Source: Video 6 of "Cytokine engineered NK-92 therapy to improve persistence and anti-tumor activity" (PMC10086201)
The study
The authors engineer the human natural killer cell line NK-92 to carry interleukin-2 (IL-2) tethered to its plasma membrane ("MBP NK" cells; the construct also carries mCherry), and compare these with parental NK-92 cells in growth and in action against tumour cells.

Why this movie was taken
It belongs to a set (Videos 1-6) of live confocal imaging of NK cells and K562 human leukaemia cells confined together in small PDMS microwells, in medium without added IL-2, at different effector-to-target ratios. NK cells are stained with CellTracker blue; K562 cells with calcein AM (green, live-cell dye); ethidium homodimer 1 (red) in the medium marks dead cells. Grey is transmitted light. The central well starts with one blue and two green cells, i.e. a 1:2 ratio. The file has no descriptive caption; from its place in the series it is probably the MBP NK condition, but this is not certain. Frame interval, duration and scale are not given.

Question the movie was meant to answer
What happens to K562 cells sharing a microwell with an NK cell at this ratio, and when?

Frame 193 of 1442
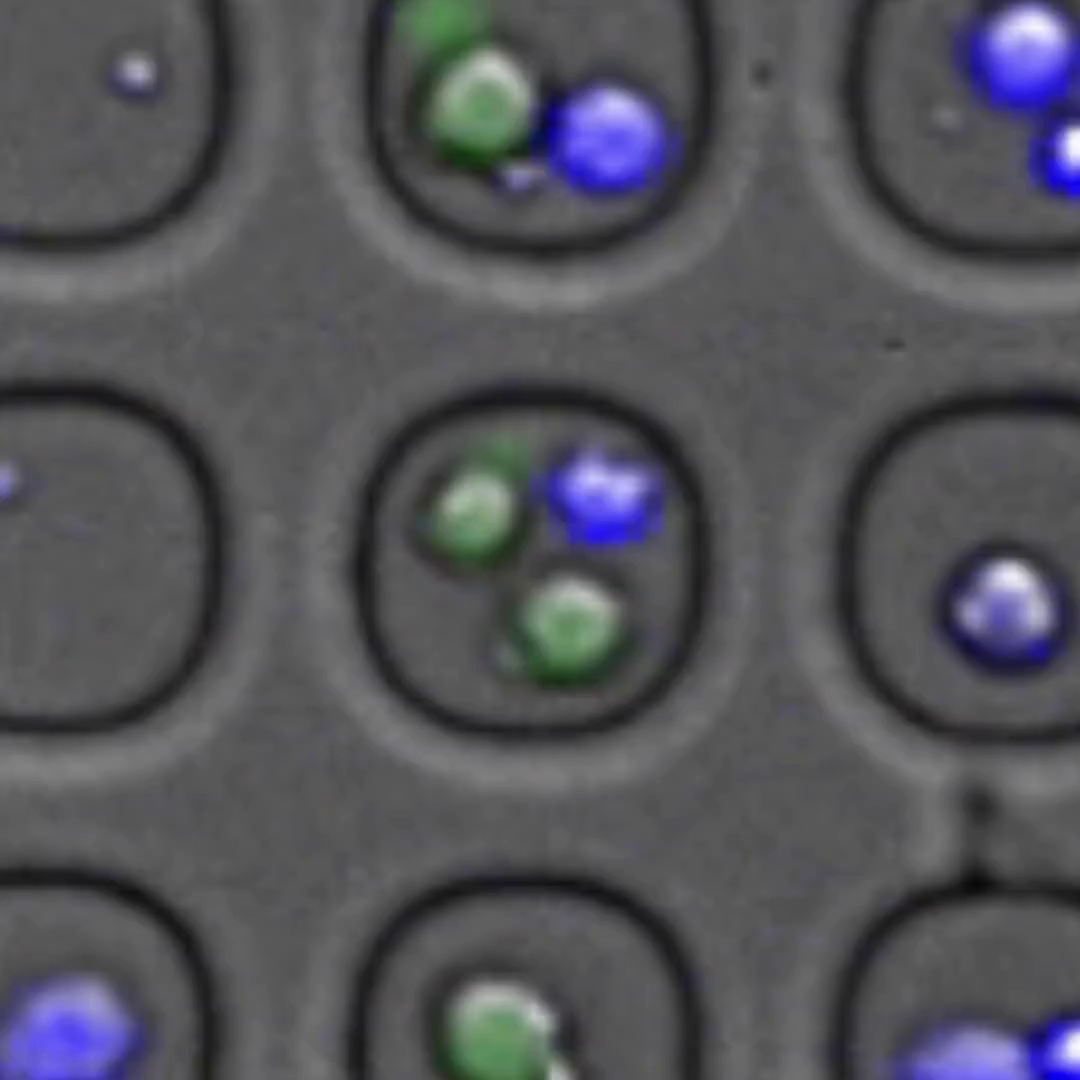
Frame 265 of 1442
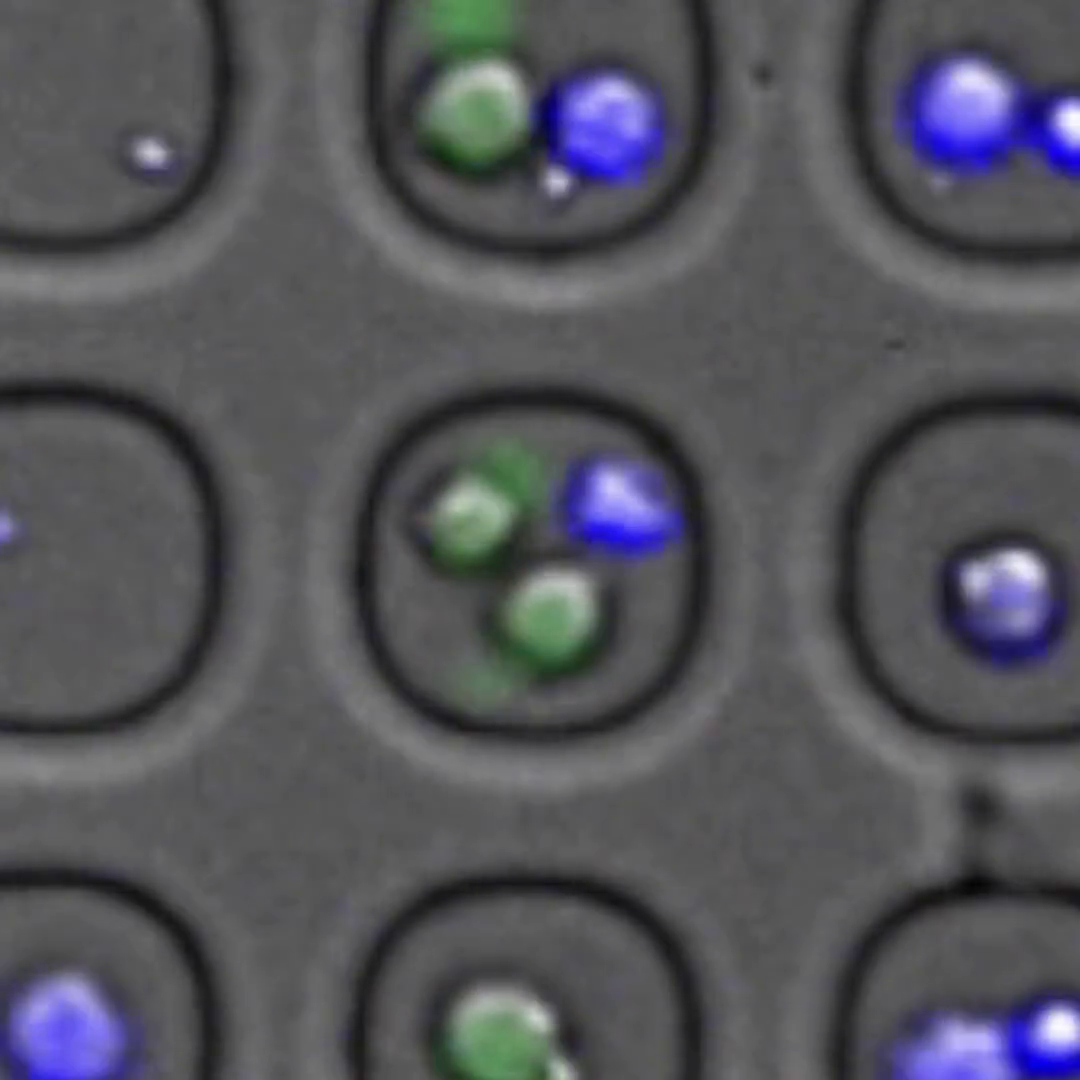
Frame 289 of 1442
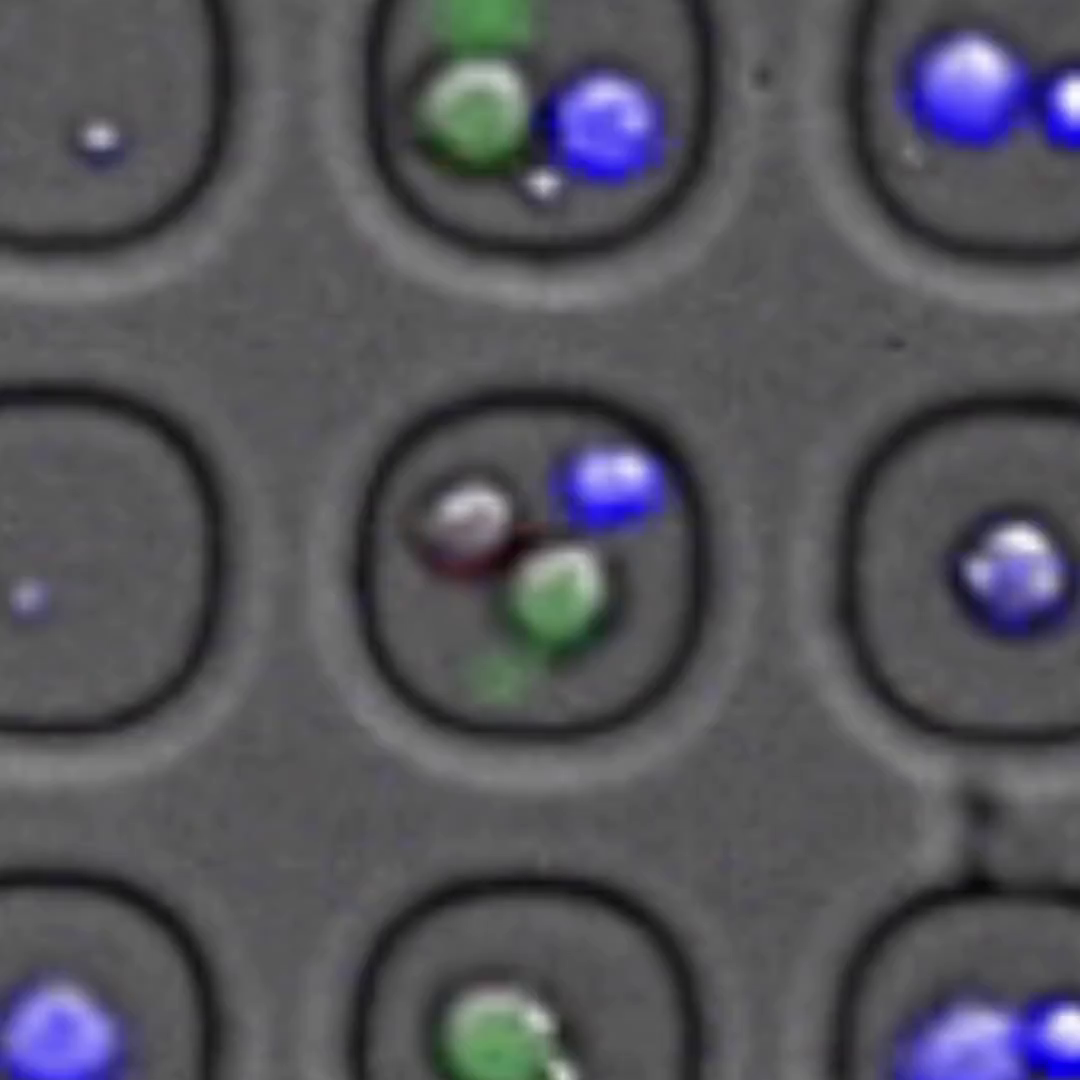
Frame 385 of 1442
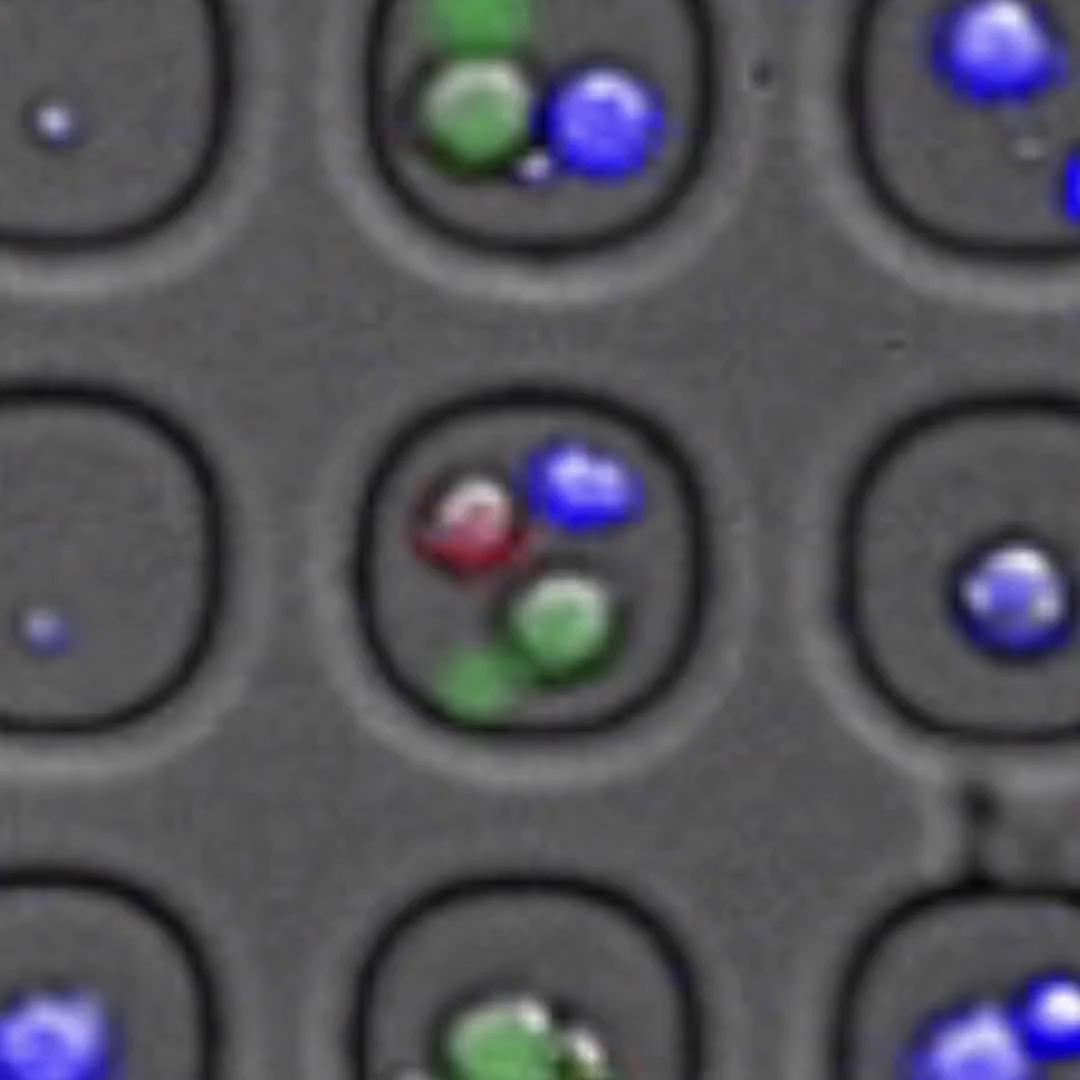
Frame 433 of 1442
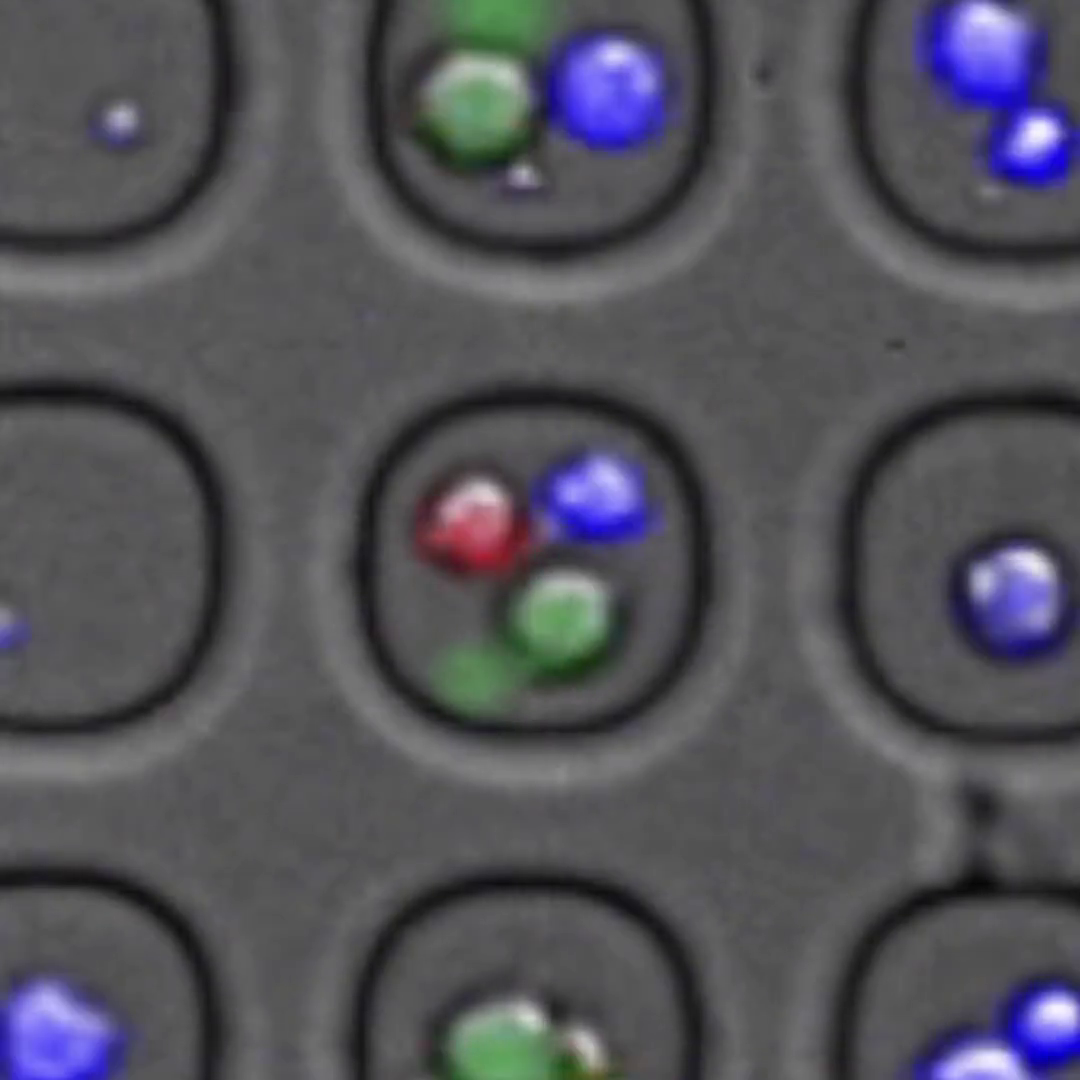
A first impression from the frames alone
Injury starts almost together in both targets, although their membranes fail far apart. Seen: the smaller K562 cell has a calcein-filled bulge by frame 193 and the larger by about 241, roughly two images apart. They lose calcein at 265-289 and 697-721, about 18 images apart. Inference: the one-then-the-other order of membrane failure need not mean serial attack. Both cells may have been injured in one early period, by brief touches or a shared factor such as secreted granule contents, death ligands or confinement stress, and then differed in resistance. Scoring kills by calcein loss or ethidium would give the wrong attack time. The NK cell shows no firm synapse with either target, and bulging can also be spontaneous.

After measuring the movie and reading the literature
Early bulges, late bursting in two leukaemia cells
Two leukaemia cells trapped with one killer cell began to balloon about six minutes apart but burst almost an hour apart; this is one pair, and because the delay from ballooning to bursting also varied widely in five other cells, it does not show that both were attacked together.

What cannot be tested comes first: the movie has no granzyme, caspase, calcium or granule signal, and no K562-only microwell was found in the source paper. The cause of injury in these two cells is therefore open.

What is seen is clear. The movie has 61 true images, about 3 minutes apart if Figure 5A, which prints this well, gives the clock. The smaller K562 cell grows a calcein-filled balloon at image 9; the larger one, with a faint shoulder a little earlier, has a measurable balloon at image 11. The smaller empties at image 13, the larger at image 31. One pair thus starts about 6 minutes apart and ruptures about 54 minutes apart.

The reader's narrow caution survives. In 7 of 10 K562 cells traced to lysis in three MBP movies a single balloon came before calcein loss, by 2 to 20 images. Three of 10 showed no clear balloon, so ballooning is no universal first sign. In one well the calcein signal vanished under overlapping NK cells and poor focus for images 7-18 and came back, so calcein alone can also mislead.

The wider claim, injury of both cells in one early attack, is unproven. The NK cell touches the smaller target early and is never seen touching the larger one in 30 images. Onsets this close occur in 4 of 20 comparisons with cells elsewhere, but in only 1 of 10 when this pair is left out, so a shared trigger here is not excluded. The loss times suggest another split: the larger cell's loss at image 31 lies inside the 17-34 range of eight other cells, whereas the smaller, contacted cell is the outlier. One contact kill beside one death of another cause fits as well as a joint hit.

Background death is a concern. Of four MBP-session K562 cells with no NK cell in view, three lysed, two after ballooning, and one survived; all four wells are cropped, so NK cells may be hidden. Calcein fell 63-79% in the first six images in 7 of 7 MBP-session cells against 22-27% in 5 of 5 parental measurements. The sessions differ, but partial recovery argues against bleaching alone. In parental movies, 0 of 8 cells ballooned and lost calcein; some blebbed, and one of these recovered.

The nearest opened paper, PMC2980494, already reports swelling deaths in PDMS wells without NK cells and fast or slow calcein leakage after NK contact. Only the paired timing in this one well is left as new. Matched K562-only wells, then reporters of granzyme and caspase activity, would decide.

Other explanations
1. Early NK hits on both cells, then different resistance (reader's main idea; about 25%). For: NK touches A at the start; onsets only 2 images apart, uncommon among other pairs (1 of 10). Against: 0 of 30 images show contact with B; no hit readout.
2. A killed by NK contact, B by background or light/PDMS stress (about 30%, a version of the best reading). For: A's loss is the earliest of 10, B's is within the range of others; deaths with no NK in view 3 of 4; session-wide green fall. Against: no K562-only well; 1 of 4 survived the same exposure; cropping can hide NK cells.
3. Shared soluble factor or released granules (about 12%). For: close onset without contact. Against: no secretion readout; balloons also in wells elsewhere.
4. Bulge as reversible blebbing, not injury (about 5% here). For: one parental cell (Video 3) blebs from image 28, re-rounds by 39-45 and keeps calcein; one parental cell (Video 2 centre) scores 45% at image 3 and 37% at image 10 on my shape measure and returns to about 0, so the measure is not specific to injury. Against: 7 of 7 single balloons in MBP movies ended in calcein loss.
5. Focus/display artefact: rejected for bulges A and B, but real for calcein loss elsewhere: s5 central K562 shows almost no green in images 7-18 and is green again from image 20.
(Percentages overlap where marked as versions.)

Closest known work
PMC2980494 (opened) is nearest: calcein-labelled 221 cells in PDMS wells, in a survival test without NK cells, die by swelling with calcein loss, and bleaching is corrected; NK kills (n = 117) split into fast swell-and-burst (about 30%) and slow leak, about half with blebbing, with no relation between conjugation time before leakage and type of death. Same: swelling, variable leakage. Left as new: one pair sharing an NK cell, with balloon onset and lysis timed separately; a detail, not a mechanism.
PMC4820656 (opened): NK and K562 in microwells; spontaneous death a few per cent, and it cannot be excluded among late kills.
PMC1828617 (opened): serial killing strictly sequential, no simultaneous kills, dead-dye scoring.
PMC5562680 (opened): NK-92MI microwells, late first kill then quick serial kills; bystander effect discussed.
PMC8410835 (abstract only): additive, reversible sublethal CTL damage.
PMC6092488 (abstract only): granzyme/caspase reporters in NK targets.

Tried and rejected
Bulges as noise or display: rejected by control boxes. Parental Video 1 right-hand cell as an NK-free control: rejected, an NK cell is beside it. An earlier count of 6 of 20 close pairs used by-eye onsets and included the first MBP movie's right well; dropped because several new cells fall into that well at image 14 and identity is lost. With shape-measured onsets and the central cell of that movie added it is 4 of 20, or 1 of 10 without A and B. Cell A trace in a check after image 13 is contaminated by B and not used. Bleaching as sole cause of the green fall: not sufficient, green partly recovers. Video 6 is the main movie; Videos 7-8 not opened (limit reached).

